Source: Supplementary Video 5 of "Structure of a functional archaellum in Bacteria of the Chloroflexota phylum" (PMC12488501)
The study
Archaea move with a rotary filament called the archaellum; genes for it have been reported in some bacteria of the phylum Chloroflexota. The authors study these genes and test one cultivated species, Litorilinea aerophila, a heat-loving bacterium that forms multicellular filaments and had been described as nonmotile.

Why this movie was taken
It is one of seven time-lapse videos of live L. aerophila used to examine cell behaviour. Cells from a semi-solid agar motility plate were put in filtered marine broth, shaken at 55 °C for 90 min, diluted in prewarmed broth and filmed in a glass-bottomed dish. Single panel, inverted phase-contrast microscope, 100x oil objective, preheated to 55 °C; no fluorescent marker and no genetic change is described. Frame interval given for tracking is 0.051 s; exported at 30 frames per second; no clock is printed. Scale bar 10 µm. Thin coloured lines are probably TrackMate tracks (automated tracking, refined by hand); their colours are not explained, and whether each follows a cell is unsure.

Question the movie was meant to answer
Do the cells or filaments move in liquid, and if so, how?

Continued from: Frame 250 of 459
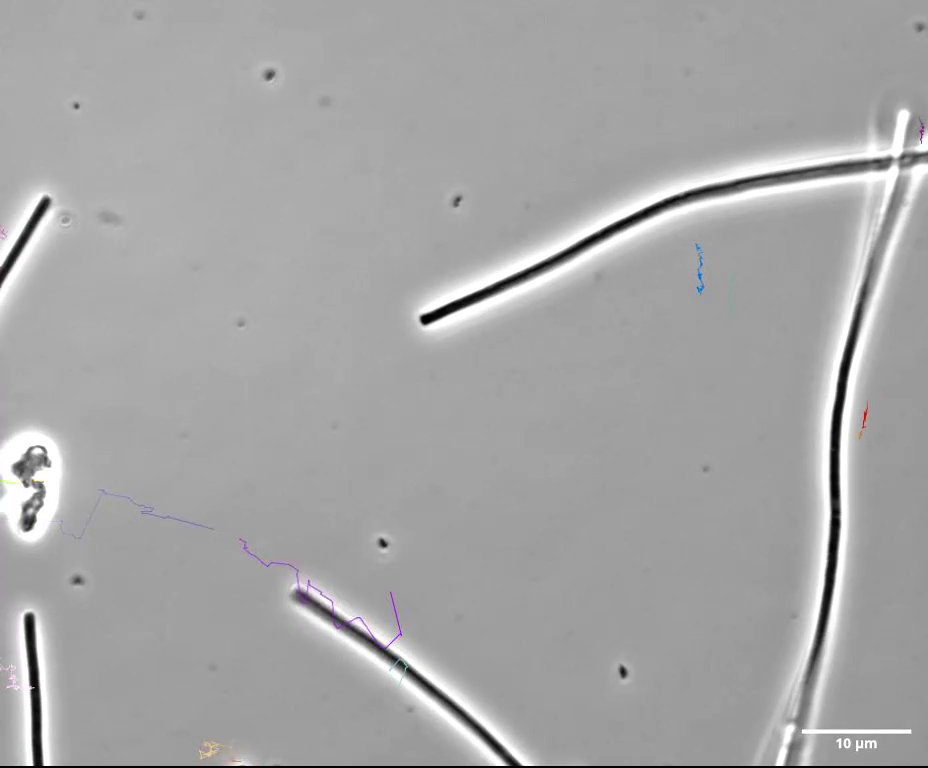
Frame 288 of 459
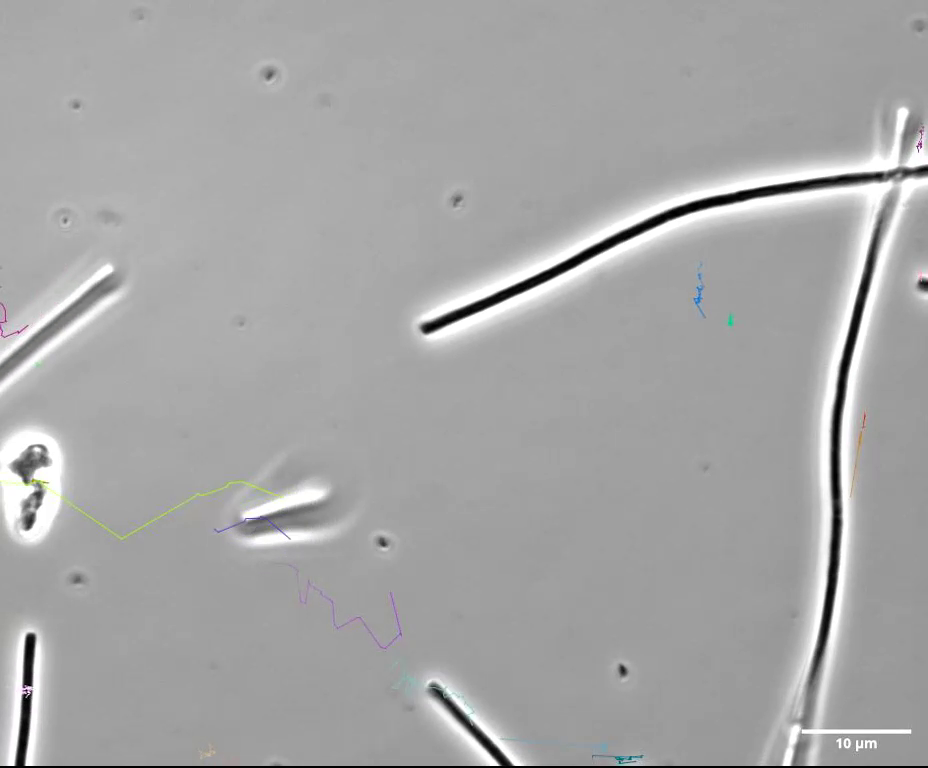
A new short chain, about 9–10 µm long, swims across with the fastest sustained travel yet: roughly 17 µm in 1.3 s (13 µm/s) after emerging beside the debris clump. Its axis swings about 30° within 0.3 s, then partly back, along a zigzag path. That is far more than thermal rotation should give, and fits a light rod wobbling under off-axis thrust, probably from unseen rotary filaments.

The fast chain's trailing end meanwhile advances about 15 µm in 1.9 s (8 µm/s), mainly along its axis. The long bent chain stays almost still until a late 1 µm slip, so drift in its layer explains neither run, though the short chain shares the drift direction.

The upper-left chain first draws back slightly, then its tip sweeps 10 µm, mostly sideways. Another tip enters below and withdraws. Stuck specks also blur early on, so the focal plane moved; that change in sharpness says nothing about rolling.

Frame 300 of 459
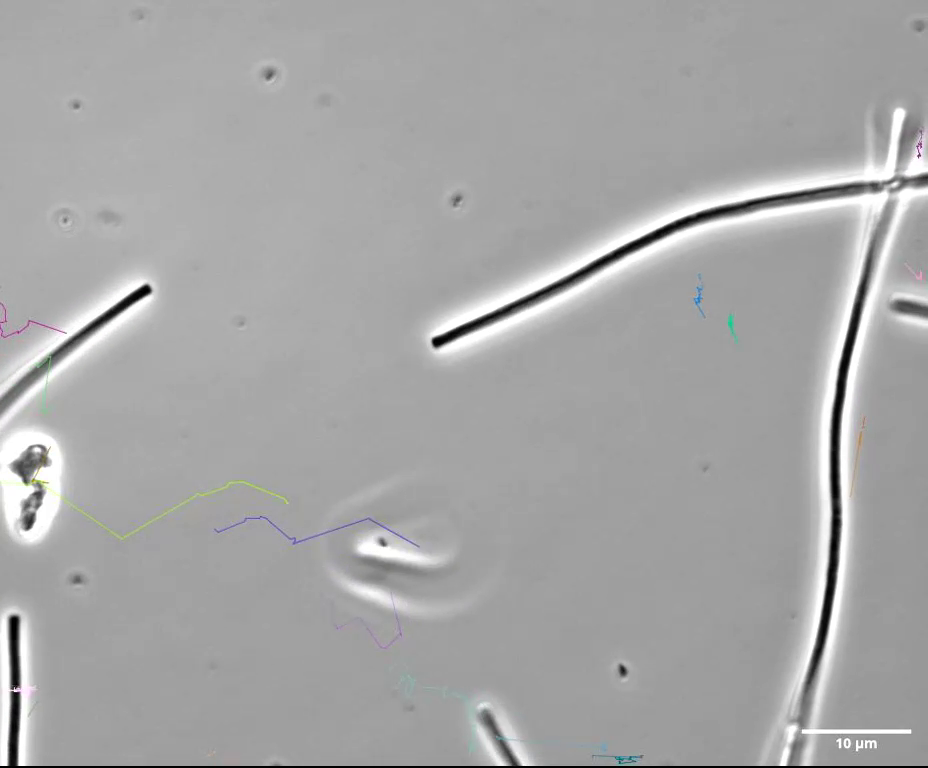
The short chain keeps swimming and speeds up. It covers about 11 µm in 0.6 s (near 18 µm/s), then turns roughly 35° in the last 0.2 s and heads off along its new axis. It passes a stuck speck without moving it and blurs heavily, so it is away from the speck's plane and not gliding on that surface. Drift adds to its final step, because the long bent chain, nearly still until then, slips almost 1 µm sideways in 0.1 s.

The fast chain swims on and is leaving view: its trailing end advances another 5 µm (about 8 µm/s) in the heading it has kept since it appeared, its end still swinging and passing in and out of focus. Other chains move against the drift. The lower-left tip advances and swings about 2 µm the opposite way. A different chain, which has just come in past the right edge, advances tip first by 2–3 µm toward the right-hand chain; this might be propulsion, though most of it is out of view.

The upper-left chain advances 3–4 µm in bursts. The right-hand chain stays put.

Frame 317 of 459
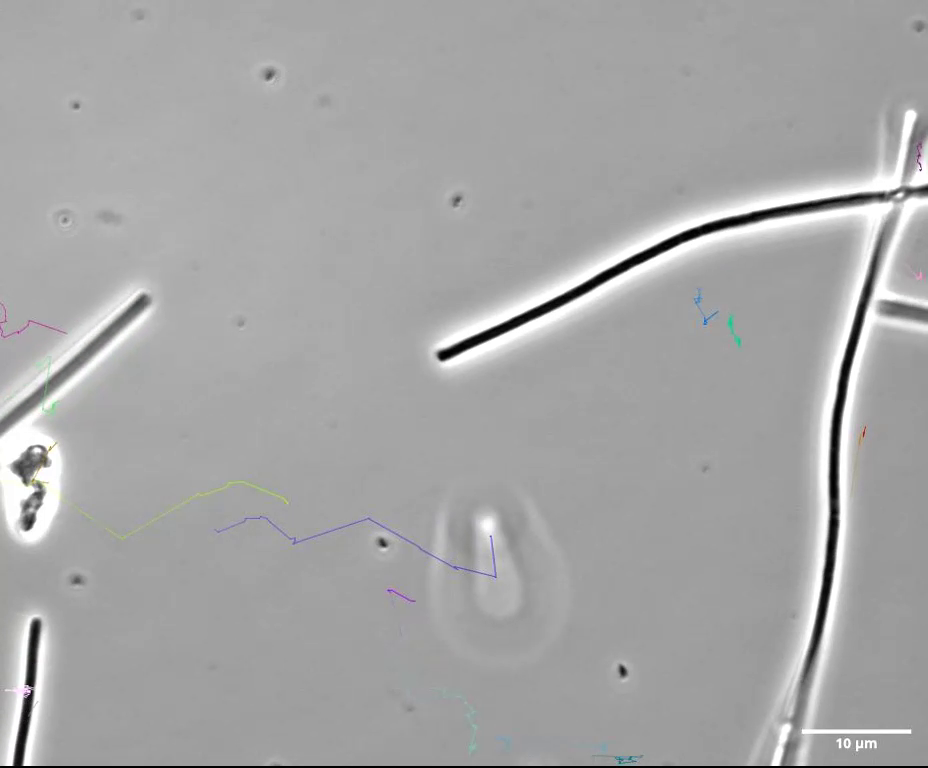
The short chain now appears to swim, turn and reverse, the best candidate yet for a change in thrust direction. It covers about 10 µm in the first 0.55 s (near 18 µm/s) while its axis turns roughly 70°. It then stalls, and over the last 0.3 s backs up 3–4 µm along its new axis, with the former trailing end leading. During this retreat the long bent chain slips only about 0.4 µm the opposite way, having made most of its 1.3 µm slide in the first 0.15 s, so drift cannot explain it. A rotary motor switching spin direction would; the chain is blurred throughout, so some of the motion could be tilting.

The fast chain's trailing end moves on at about 8 µm/s and leaves view, so that chain swam from one side of the field to the other without reversing. The chain at the right edge edges forward less than 1 µm and blurs beside the right-hand chain. The upper-left tip swings one way, then back as it defocuses while stuck specks stay sharp, so that chain changed height. The right-hand chain pivots about 2° around its middle.

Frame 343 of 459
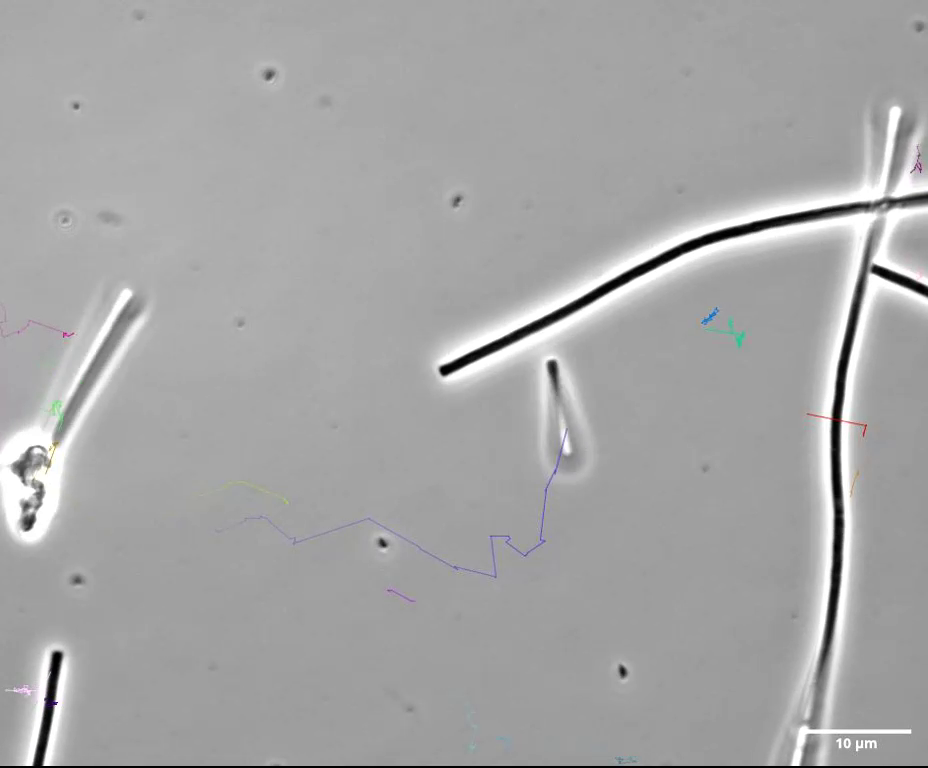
The short chain really did reverse: the retreat that began earlier becomes a sustained run, with the former trailing end leading, so tilting alone no longer explains it. For about 0.45 s it mostly slips sideways while still blurred. It then drives about 12 µm along its axis in 0.9 s (near 14 µm/s), similar to its speed before reversing. Over the last 0.65 s the long bent chain slides nearly 2 µm the opposite way, so this run goes against the local drift, the clearest separation of swimming from flow so far. A rotary motor switching direction would produce this, though neither filament nor switch is visible. The leading end comes closer to focus, so the chain is also changing height.

The upper-left chain swings about 20° in the last 0.2 s and tilts out of focus. The chain at the right edge swings about 15°, comes into focus and brings its tip up to the right-hand chain, also against the drift. The right-hand chain pivots about 3° around its middle.

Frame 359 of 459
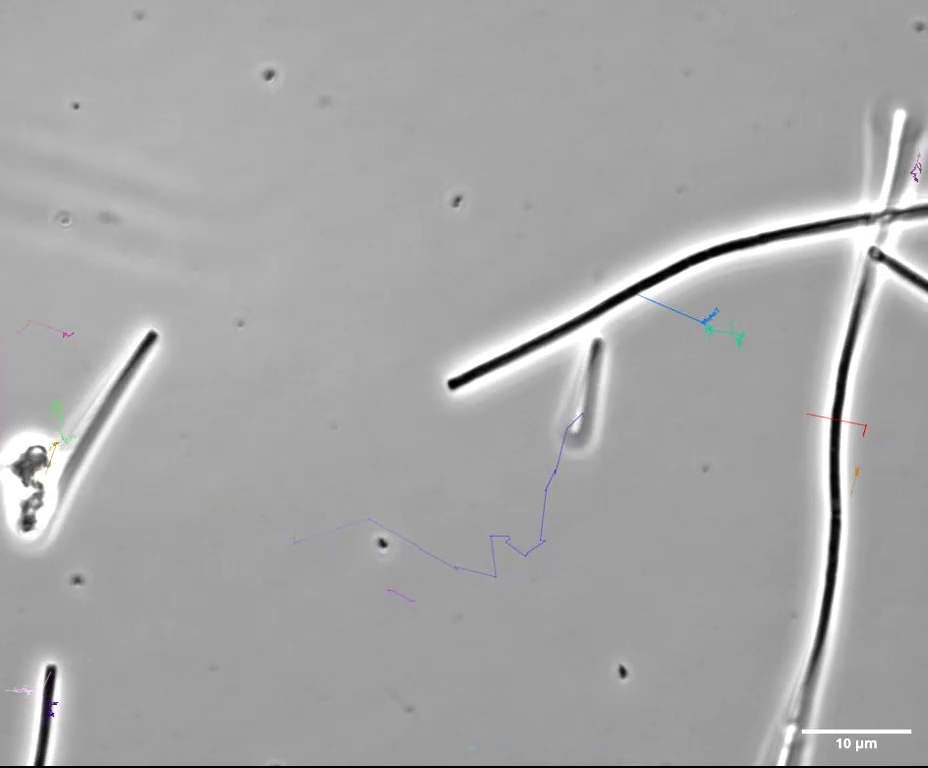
The short chain's reversed run stalls as it meets the long bent chain, probably because that chain obstructs it. Over about 0.55 s it still gains roughly 4 µm lengthwise (7 µm/s, half its earlier speed), rocking about 15° from side to side, while the bent chain slides about 1.3 µm toward it. The sharp leading tip lies at a similar height, so contact is plausible, and the bent chain shows no visible deflection.

The short chain then backs off about 2 µm in 0.25 s, both ends moving together. Fluid drag stops a bacterium almost instantly, so it should not bounce by inertia, and the bent chain is nearly still by then. A brief change in thrust from unseen rotary filaments could explain the retreat, though tilting and local flow remain possible; it is too short to call another reversal.

The upper-left chain shifts about 4 µm and tilts into focus. The chain at the right edge turns about 8° more with its tip still beside the right-hand chain, which barely pivots.

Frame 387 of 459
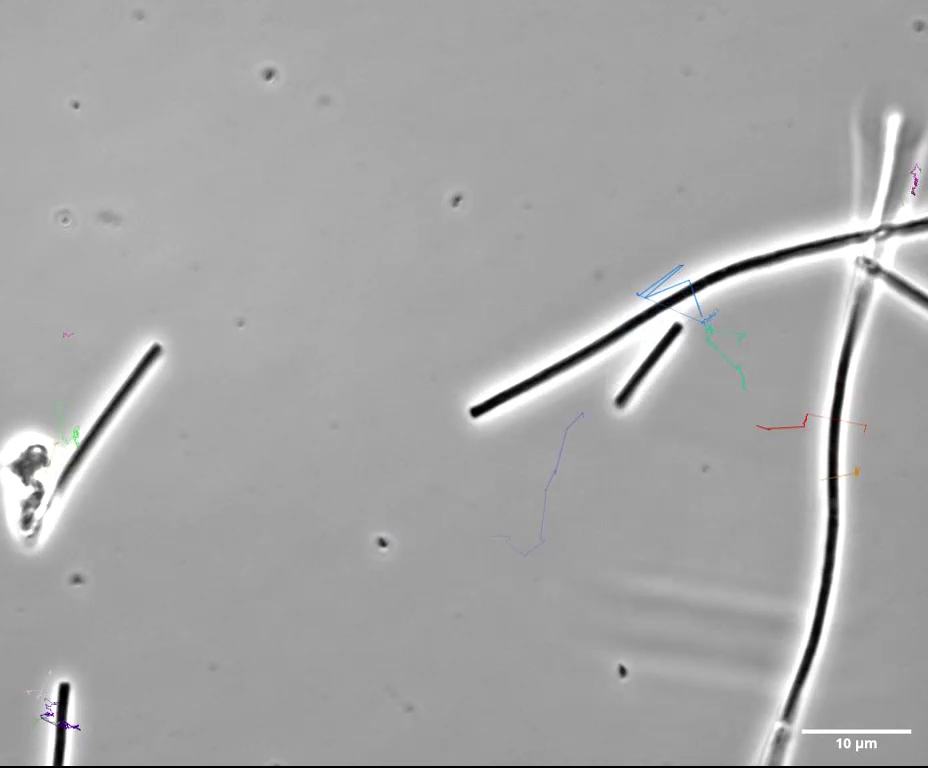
The short chain resumes its reversed run, with the same end leading, meets the long bent chain and is deflected along it. In the first 0.45 s it advances 3–4 µm until its tip reaches the bent chain. Over the next 0.7 s it goes back about 2 µm in the same direction as the bent chain slides, so drift or contact can explain this retreat without a motor switch. Its axis swings about 25° overall, closer to parallel with the obstacle. It then moves 4.3 µm in 0.25 s (near 17 µm/s), parallel to the bent chain, which is then almost still. Thrust from unseen rotary filaments, redirected by the obstacle, probably drives this. The chain also levels into sharp focus.

A very blurred object, probably a chain far from focus, crosses at roughly 45 µm/s, about 25° off its axis, while its axis rocks by 15–20°. It might be swimming, but so much sideways slip suggests stronger flow at another height, so I can't rule out flow for defocused runs. The left-hand chains shift only 1–2 µm, and the right-hand chain barely moves.

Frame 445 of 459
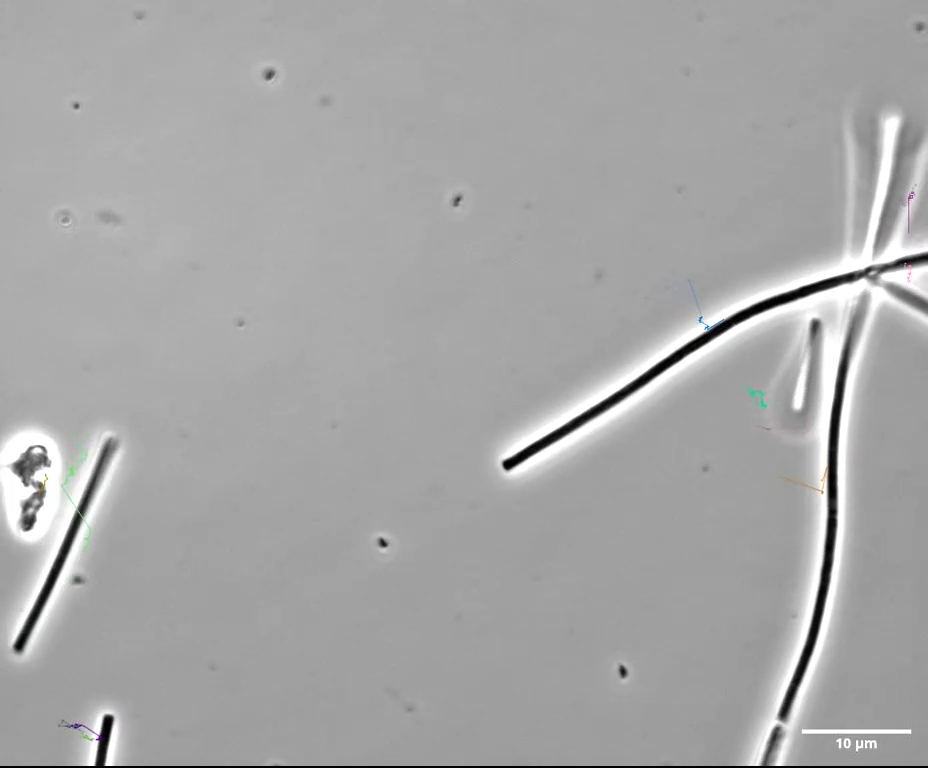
The short chain swims along the long bent chain, then turns across it, so the obstacle is probably redirecting its motion. Over the first second it nudges up and draws back slightly, then its tip advances about 6.5 µm in 0.5 s (13 µm/s). The bent chain moves only about 2 µm then, so drift explains little of this run. Next the trailing end swings round by about 4 µm while the front slips back some 2 µm along the obstacle, turning the axis about 45° in 0.5 s and then half-way back; the turning point lies nearer the front, but the front is not held. The trailing end is contrast-inverted while stuck specks stay sharp, so the chain has tilted, perhaps because unseen filaments keep pushing while its front is obstructed. It ends near-parallel to the right-hand chain; its last movement is largely sideways, so drift or contact may contribute.

The bent chain slides 5–6 µm in 3 s, almost entirely sideways and without bending visibly, still like passive transport. The upper-left chain backs off past the debris, then swings about 24° in 0.5 s, with its roughly 20 µm length now in view. The lower-left tip moves about 5 µm, mostly sideways the other way.

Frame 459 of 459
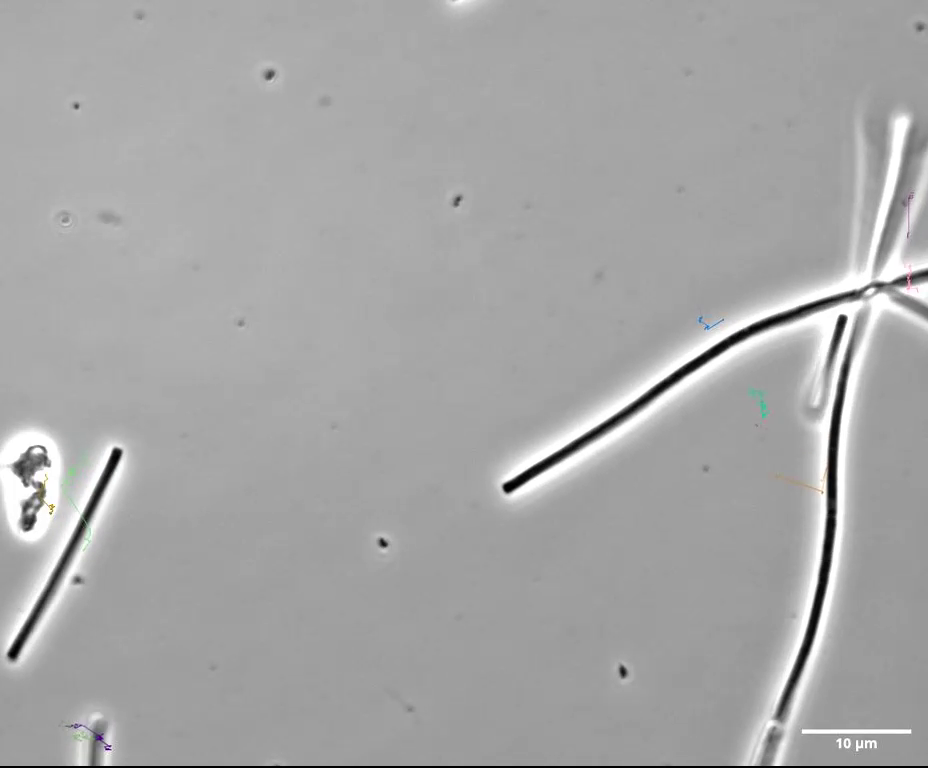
The short chain stays pushed into the corner between the long bent chain and the right-hand chain. Its tilted front slips about 3 µm along the bent chain in 0.45 s (roughly 6 µm/s) while that chain slides under 1 µm. Continued thrust, probably from unseen rotary filaments, would hold it there. It then rocks about 12° in 0.1 s without escaping.

The late movements look more like shared flow. In the last 0.25 s the bent chain slides about 1.4 µm sideways, the short chain's tip is carried back about 1 µm, and the upper-left chain shifts nearly 1 µm the same way. The right-hand chain pivots slightly then, through flow or contact.

Overall, sustained runs, rolling, and a reversal against local drift show that some chains swim in liquid. The movie cannot identify the filament, and the longest chains show no clear propulsion.

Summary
*Litorilinea aerophila* grows as stiff chains of cells joined end to end. In liquid at 55 °C, some of these chains swim, probably pushed by rotary filaments too thin to see here. During the first 7 s, the free chains turn independently, but shared drift makes their travel hard to interpret. From about 7 s a 28 µm chain crosses the field mainly along its axis at roughly 7–12 µm/s, until its trailing end leaves view at about 15.7 s, never reversing. From at least 9 to 13 s its slight bend rolls around the axis about 3.5 times per second. From about 13 s, a 9–10 µm chain swims at 13–18 µm/s. It turns and stalls, then backs up at about 16 s and runs the opposite way, against local drift, until about 17.5 s. It then meets the long bent chain, is deflected along it, and ends in a corner beside the right-hand chain at 23 s. The bent chain itself slides about 33 µm, mostly sideways, without visible propulsion or rolling. The right-hand chain stays largely in place, perhaps tethered.

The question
The movie answers the first part fairly clearly: some chains move actively in liquid. The best evidence is the short chain's reversed run against local drift (frames 317–343) and the 28 µm chain's advance and steady rolling while the bent chain was nearly still (frames 225–250). Flow also moves chains, so not all travel is swimming.

How they move is answered only partly. Rigid travel, regular rolling (frames 186–250), reversal and movement through different heights fit rotary propulsion better than surface gliding or body waves. The movie does not show a filament, a motor or the genes responsible, so it cannot establish that the archaellum drives swimming. Electron microscopy in a later study found the archaellum at the cell poles of motile *L. aerophila* (PMC13319060).

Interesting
First, the 28 µm chain rolls about 3.5 times per second, and the height of its leading end changes a quarter-turn out of step with its bend, as rigid rotation requires. This is probably body counter-rotation balancing filament torque. I am fairly sure it rolls, but not of its sense of rotation. By my rough estimate, turning such a chain takes at least 350–400 pN nm, more than the 160 pN nm measured for one archaellum of the archaeon *Halobacterium salinarum* (PMC6534597), so several motors may work together. Imaging of chains with a bead attached, plus filament labelling, would test this.

Second, the short chain reverses as one unit. Its cells may switch motor direction together, or one end may dominate. The reversal is convincing, but the coordination is a guess. Labelling filaments along swimming chains and filming reversals would show which cells act.

Third, the shorter chain swims faster, but less than threefold, and the longest chains show no clear propulsion. If motors worked only at the ends, where archaella have been seen, drag should slow long chains strongly; motors spread along the chain would make speed less dependent on length. Two swimmers make this weak evidence, and drift and height differ between them. Long chains might also lack archaella, since filaments are reported to become motile as they shorten (PMC13319060). Flow-corrected speeds for many chain lengths, with electron microscopy of filament positions, would test it.

